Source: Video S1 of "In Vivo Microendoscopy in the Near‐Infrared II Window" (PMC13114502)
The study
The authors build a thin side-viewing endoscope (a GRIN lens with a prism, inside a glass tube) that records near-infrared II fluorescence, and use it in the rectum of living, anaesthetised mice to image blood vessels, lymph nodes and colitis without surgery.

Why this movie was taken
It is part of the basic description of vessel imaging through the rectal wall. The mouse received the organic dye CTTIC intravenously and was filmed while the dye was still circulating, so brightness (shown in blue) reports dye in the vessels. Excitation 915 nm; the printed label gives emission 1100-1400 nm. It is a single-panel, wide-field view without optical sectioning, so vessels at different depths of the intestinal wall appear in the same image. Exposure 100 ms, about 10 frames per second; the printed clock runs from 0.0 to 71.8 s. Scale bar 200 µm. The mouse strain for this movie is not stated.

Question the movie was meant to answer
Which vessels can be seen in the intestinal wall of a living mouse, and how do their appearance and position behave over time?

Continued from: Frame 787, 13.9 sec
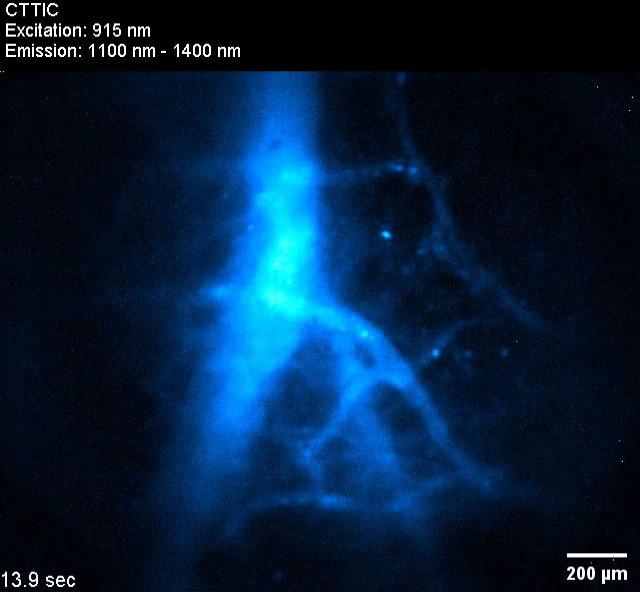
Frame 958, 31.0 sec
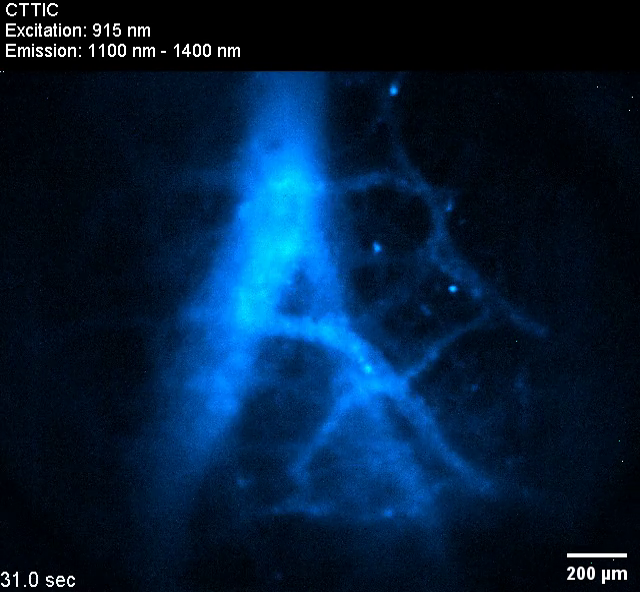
The outer layer now rocks past the plexus in a recognisable rhythm: the deep vessel withdraws slowly, then returns in a quick stroke. Returns fall near 14.5, 17.5, 20.2, 23.2 and 25.6 s, about 2.4-3 s apart. In the largest, from 17.2 to 17.8 s, its broad limb sweeps about 300 µm, while the winding vessel shifts only about 70 µm or less throughout. From about 26 to 31 s the swings are mostly smaller, and the crotch stays partly clear of the winding vessel. A pace near 20 per minute is slower than the 75-97 breaths per minute reported for isoflurane-anaesthetised mice [PMC4858227] and nearer the roughly 15 per minute of pacemaker cells in mouse colon [PMC7806270]. Rhythmic muscle activity is therefore plausible, but slow breathing is not excluded because neither was recorded. The large vessel's limb is dimmest when displaced furthest and recovers afterwards, so its dye content need not have changed.

The side branch can now be followed from the winding vessel to the slender one and keeps both attachments, supporting a true anastomosis that could offer blood an alternative route. Faint strands in the dark tissue beside it may be smaller vessels.

One point there persists throughout, probably lodged or adherent. Points in the transverse vessel cluster at 16.6 and 28.0 s but are largely gone by 31.0 s, so blood may carry some.

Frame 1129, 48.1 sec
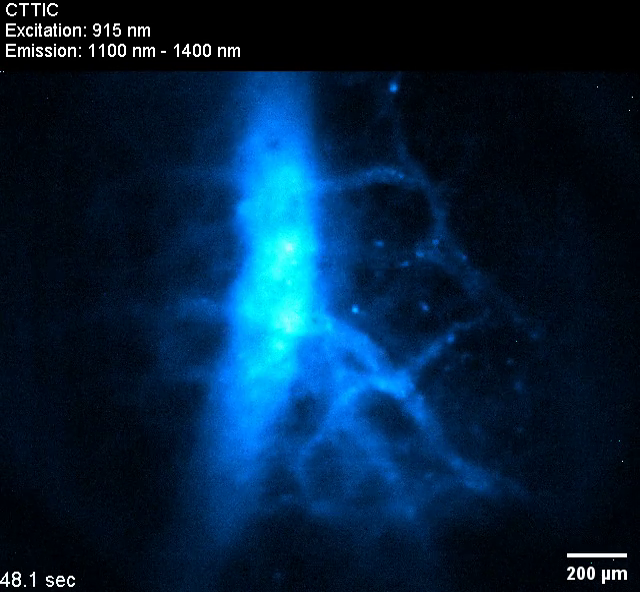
The outer layer keeps rocking past the plexus, with blood filling both throughout. After quick returns near 31.3 and 34.0 s, the deep vessel makes an abrupt outward move: between 34.3 and 34.9 s its broad limb is carried roughly 300 µm sideways and its trunk also shifts. It comes most of the way back by about 36 s, a swing as large as any since 17 s. The withdrawal uncovers a strand beside the trunk, probably the winding vessel's hidden upper stretch, still filled. A quieter spell follows until about 41 s, and clear swings then resume, with further returns near 41.5 and 46.9 s. The plexus shifts only about 50 µm or less. The rhythm is thus intermittent, which suits bouts of muscle activity, though breathing was not recorded. The deep vessel's brightness recovers after the large swing, so circulating dye shows no obvious loss over these 17 s.

The winding vessel's continuation reappears beyond the deep vessel, further favouring crossing. Near its meeting with the side branch, a dark slit opens by 42.4 s between the winding vessel and a second strand, probably the deep vessel's other limb or a neighbouring vessel. A faint strand recurs across the dark tissue toward the slender network, so it is likely a real small vessel.

One point there persists, probably lodged; another is gone by 34.0 s. A third appears at the same place at 39.4 and 48.1 s, fitting intermittent focus or successive passing particles.

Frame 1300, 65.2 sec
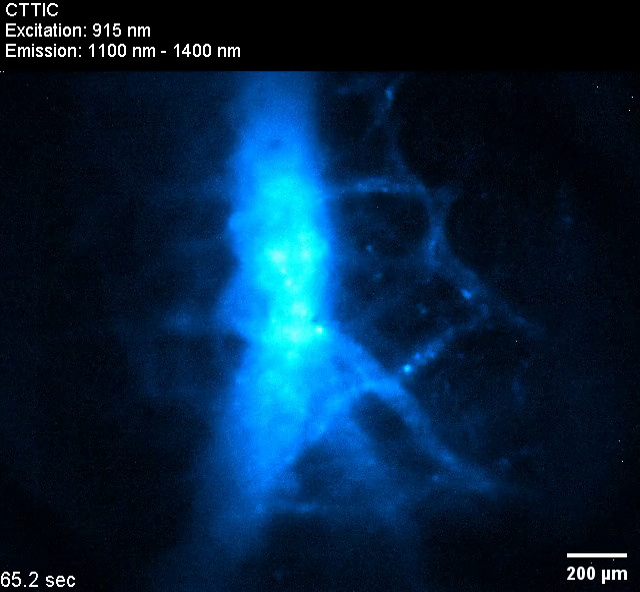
The outer layer rocks past the plexus in a regular series of strokes, with both layers filled. The deep vessel withdraws from 48.4 to 49.3 s, then sweeps back about 300 µm by 49.9 s. Further quick returns follow near 52.4, 55.3 and 58.3 s, so the strokes come about 3 s apart, each followed by a slower withdrawal. They are mostly smaller after 60 s. By 65.2 s the near limb lies forward again, and the winding vessel has shifted only about 50 µm or less throughout. Such regular, lopsided strokes could come from phasic muscle contraction or slow, deep breathing. The deep vessel stays bright, so circulating dye shows no obvious loss.

At 59.5 s, the withdrawal exposes a thin strand that runs from the winding vessel, kinks, and meets a transverse vessel leading back toward the winding vessel's far end. This resembles a second plexus loop, although some contacts could be overlaps. By 65.2 s, the limb overlaps the kink again.

Bright points change along the side branch, so blood may carry some, but direction cannot be followed. A point near the loop's far corner is conspicuous at 53.8 s, whereas one in the dark tissue flickers in place, probably lodged.

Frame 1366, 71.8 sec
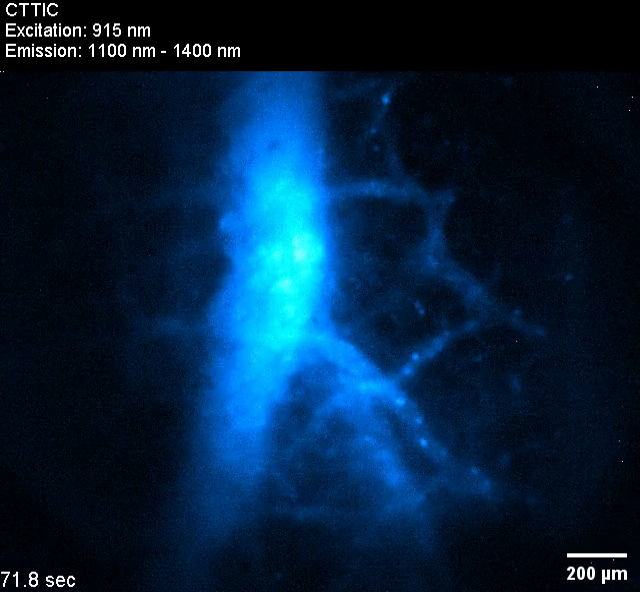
The outer layer keeps rocking past the plexus at much the same pace, with blood filling both. The deep vessel's near limb withdraws by 66.4 s, swings back roughly 150 µm by about 67.5 s, withdraws again by 69.7 s, returns by 70.6 s and has partly withdrawn at the end. The two quick strokes begin about 3 s apart, as in the previous interval, so this continues an established rhythm rather than a change of speed. Slow rhythmic muscle activity fits, but deep, slow breathing could also.

Each return uncovers the winding vessel's continuation beyond the deep vessel, strongly favouring crossing over drainage; each withdrawal exposes the kinked strand again. The blurred second band changes little while the near limb swings. It could be a neighbouring vessel in another layer, but it could still be the fork's other limb, because sliding lengthwise would shift a steeper limb less. The movie does not settle which.

Points newly line the winding vessel past the side branch, perhaps blood-borne aggregates or cells, although flow direction is unresolved; a persistent point in the dark tissue is probably lodged. Sustained brightness shows no obvious dye loss.

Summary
The rectal wall carries blood in stacked vascular layers: a sharp plexus of vessels tens of micrometres wide, probably submucosal, and blurred vessels about 200 µm wide, probably deeper collecting veins. CTTIC already filled the lumens at the start of each of three recordings, probably at separate sites. The wall kept moving while its vessels stayed filled. At the first site (to about 19 s) the trunk rocked past a steadier plexus about every 2.7 s, then came a network jump at 13.5-14.1 s and a 400 µm sweep at 14.7-15.6 s. At the second (to about 45 s) slow shear opened and re-formed a star-shaped hub (apart at 30-32 s, re-formed by 34 s). The whole view also lurched several times in one direction, by about 130-640 µm, with stillness between the last steps. At the third (to 71.8 s) the deep vessel rocked gently until 6.4 s, shifted some 350 µm sideways by 8.8 s and stayed there. It then rocked by up to about 300 µm, in bouts of strokes often 2.5-3 s apart, while the plexus usually shifted less than 70 µm. Muscle activity, breathing and slip or movement of the probe remain possible drivers.

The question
The movie answers partly. It clearly shows plexus loops, branches and large vessels staying visible for up to 72 s. Their brightness follows displacement, light or focus: at the third site the trunk dimmed briefly at 9.1 and 13.3 s and recovered within 0.6 s, and no sustained dye loss is evident. Position is unstable. Much of the layer sliding reverses (first site 14.7-17.7 s, second 28.8-34 s, third after 8.8 s), but the third site's sideways shift and the second site's lurches did not. Sliding exposed several apparent junctions as crossings, whereas the third site's side branch kept its attachments. Artery or vein identity, true depth, flow direction and mucosal capillaries are not resolved, nor is the cause of motion.

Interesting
1. The layers shear by hundreds of micrometres without visible emptying. Loose submucosa and winding vessels could let muscle move without cutting off flow. The shear is well supported; preserved flow is a guess. Test with depth-resolved imaging and flow measurement, with and without an antispasmodic.

2. At the first and third sites the outer layer often rocked about every 2.5-3 s, near 20 per minute; at the third, a quick stroke was often followed by a slower withdrawal, with quieter spells (about 36-41 s). This is slower than breathing reported under isoflurane, 75-97 per minute [PMC4858227], and nearer the roughly 15 per minute of pacemaker cells in mouse colon [PMC7806270]. Rhythmic muscle is therefore plausible, but the anaesthetic is unstated, and slow breathing or aliasing of rapid breathing at 0.3 s sampling is not excluded. Record respiration and rectal pressure, then pause ventilation briefly or relax the muscle.

3. Some bright points keep their place within a moving layer, while others come and go along vessels. Lodged aggregates, adherent leukocytes or dye-laden macrophages could explain the fixed ones, and passing particles or focus changes the others. Fixed positions are moderately certain; identity is unknown. Test by labelling leukocytes, macrophages and platelets, filtering the dye, and tracking at higher frame rates.

